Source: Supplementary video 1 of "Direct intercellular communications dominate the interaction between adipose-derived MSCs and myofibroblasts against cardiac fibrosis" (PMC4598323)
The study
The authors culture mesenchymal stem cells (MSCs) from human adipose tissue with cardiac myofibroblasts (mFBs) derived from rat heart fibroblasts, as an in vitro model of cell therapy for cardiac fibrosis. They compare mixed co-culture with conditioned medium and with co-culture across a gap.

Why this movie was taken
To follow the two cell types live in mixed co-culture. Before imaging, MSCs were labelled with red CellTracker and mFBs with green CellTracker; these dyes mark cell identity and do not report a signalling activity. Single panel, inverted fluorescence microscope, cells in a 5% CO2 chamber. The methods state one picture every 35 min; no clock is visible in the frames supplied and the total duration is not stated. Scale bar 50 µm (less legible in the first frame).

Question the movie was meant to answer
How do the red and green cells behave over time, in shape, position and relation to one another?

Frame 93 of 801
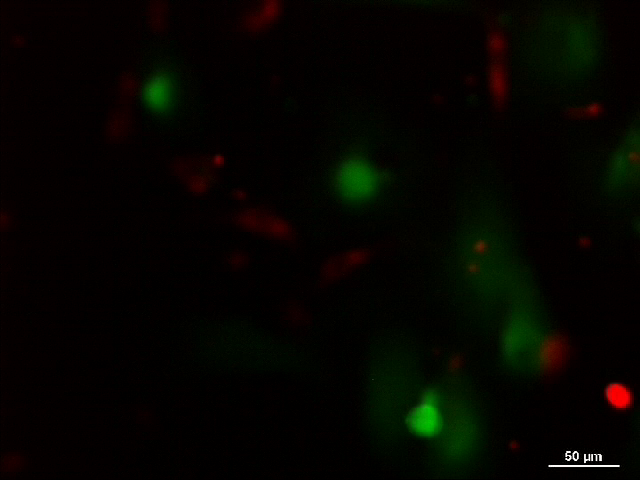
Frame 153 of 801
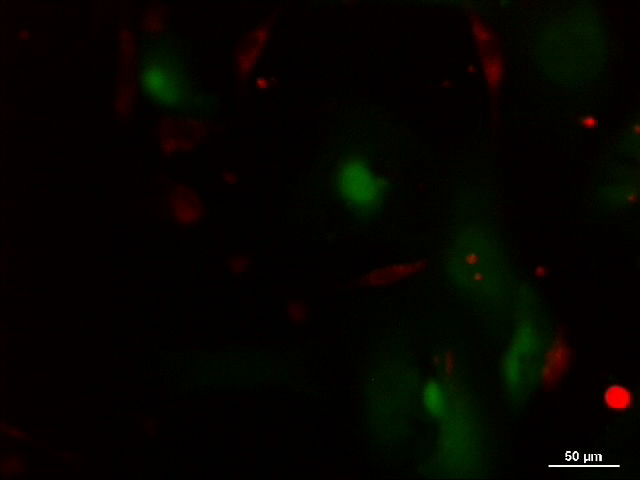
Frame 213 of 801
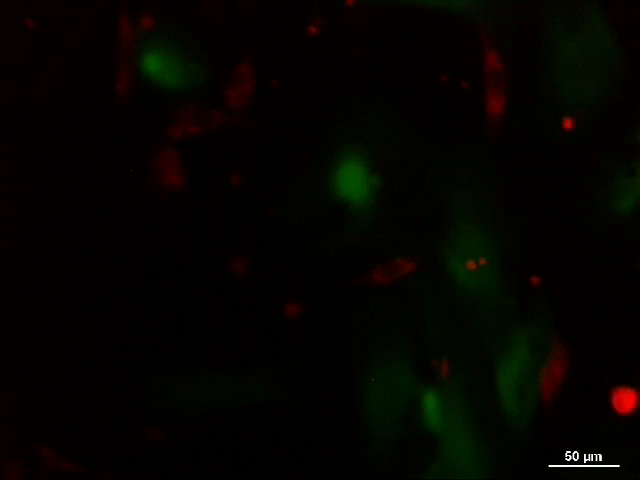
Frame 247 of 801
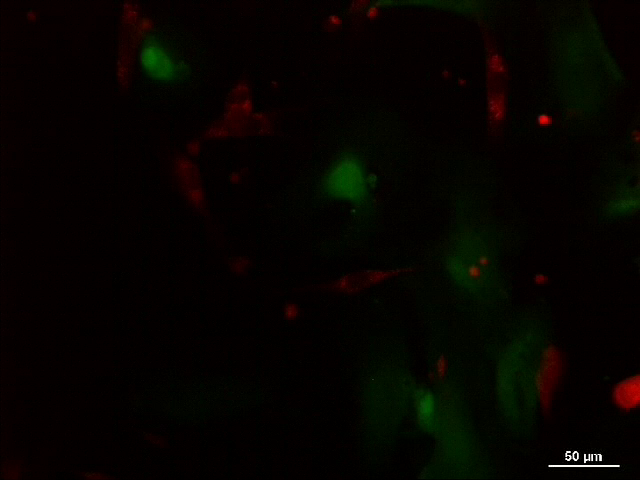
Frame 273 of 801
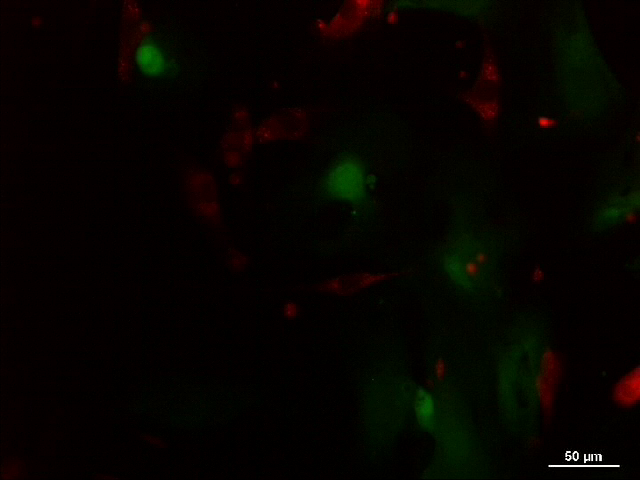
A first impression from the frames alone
The particle pair turns about half a circle in one direction, then stops and swings back and forth. Seen: the smaller particle lies lower-left of the larger at 69, below it at 138, lower-right at 161, level to the right near 206 and upper-right by 247. That is about 180° in one sense over about nine image steps (roughly 5 h), with little travel of the host. The axis then holds to about 298, swings back by 458, turns forward again to about 609 and partly back by 801, while spacing grows. The dye offset does not affect this because both particles are in one channel. Established: fibroblast nuclei and perinuclear cytoplasm can rotate. Inference: smooth turning fits internalised cargo carried by a rotating nucleus or perinuclear cytoplasm better than loose surface debris; cortical flow could also do it. The notes reported turning, but not its single direction or its arrest.

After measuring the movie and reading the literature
Paired red specks turn; the nucleus does not
Two red specks over one heart myofibroblast circle half a turn in five hours and stop, but the nucleus beside them does not turn with them, and whether a small local swirl or two separate movements caused it cannot be settled from this one case.

The culture mixes human MSCs (red) with rat cardiac myofibroblasts (green). Small red bodies, probably MSC-derived because of the label, lie over one large myofibroblast. The first reader saw two of them turn half a circle, stop, and swing.

This is one pair in one cell, with no independent movie. The turning itself is real. The file holds 41 distinct pictures, 35 minutes apart by the companion movie's clock. The pair angle goes from -132 to +47 degrees between images 3 and 11, 179 degrees in 4.7 h, with one reversal of 2 degrees that is within error. It holds near 48 degrees to image 15, then swings to 14, 83 and 57. It is the only one of 15 close pairs in the field to turn more than 100 degrees, although links for the others were not checked by eye.

The nucleus was not the carrier for most of the turn. Phase contrast of the same field from image 7 shows the host nucleus, with two nucleoli, beside the bodies. From image 7 to 11 the pair turns 117 degrees. The nucleus turns +2 degrees by image correlation; over images 7 to 14 it turns about 20 to 36 degrees the opposite way by two measures. Individual correlation steps scatter up to 20 degrees. The same method recovers the pair's turn (98 degrees) and an imposed one. Images 3 to 6, with 33 of the 179 degrees, have no phase picture. By the reader's own refuting test, the nuclear reading fails.

The cause is not settled. I first preferred two bodies squeezing past each other. Further tests weaken this: the pair's midpoint moves only 6 pixels from image 6 to 11, both bodies travel together from image 3 to 6, contact is not shown, and a passing model makes such a turn in only 2.9% of runs. A small local swirl fits those facts. But the ring around the pair turns only about 16 degrees, in a measure that phase halos contaminate, and a granule just above hardly moves. Later spacing changes fivefold, the large body arrives only at image 3, and a third body moves alone. I rate local swirl and separate motions about equal.

Whether the bodies are inside the cell is untested. They look refractile like loose debris but stay about 20 h.

The paper does not mention the bodies; Figure 4A shows part of the turn with arrows on MSC processes only. Separate, reversing phagosome motion near nuclei is known in macrophages. Interest is low.

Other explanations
1. Rotating nucleus: <5%. By the reader's own refuting test, nucleoli do not turn with the pair (i7-i14); 33 of 179 deg (i3-i6) has no phase image.
2. Whole perinuclear cytoplasm turning as one block: ~4%. Ring +16 deg against pair +117 deg over i7-i11.
3. Local swirl of a small region: ~45%, see above.
4. Separate motions or passing: ~40%, see above; weakened by a check.
5. Tug by the MSC process lying across the host above the pair: ~5%. Present during the turn, still present when it has stopped; not tested further.
6. Artefact or identity swap: <3%.
Inside or on the cell: untested, no quencher or z data. Bodies are refractile like loose debris, yet stay with the host about 20 h; the large one dims and looks swollen from i27. MSC origin is inferred from the red label only.

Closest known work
Nearest opened: PMC5719076 (keyword passages): single phagosomes in macrophages; 3 um go persistently to the nucleus, 1 um often leave again. Same: bodies near a nucleus moving with reversals. Differs: macrophages, beads, confirmed uptake, no pair turning. Left as new: one pair's half-turn beside a non-turning nucleus in a myofibroblast, cause unknown.
PMC3485219 (opened, search returned no passage; abstract opening): phagosomes with apoptotic cells in a non-professional phagocyte; uptake not shown here.
PMC7373612 (not opened, abstract): myofibroblasts phagocytose dead cells.
PMC9512794 (not opened, abstract): rotation of single phagosomes, not pairs.
Fibroblast nuclear rotation is a recalled lead only; checks found no open paper on it.

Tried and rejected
Nuclear rotation (two measures, i7-i14). Drift or colour offset. Identity swap. Repeated frames. Isotropic random steps. My own first account, passing at contact: contact not shown, midpoint nearly fixed, passing model 2.9%; kept only as one of two open causes. My straight-line argument (closest approach 0.2 px) shows only that a pass would be nearly head-on. Micron scale could not be fixed.

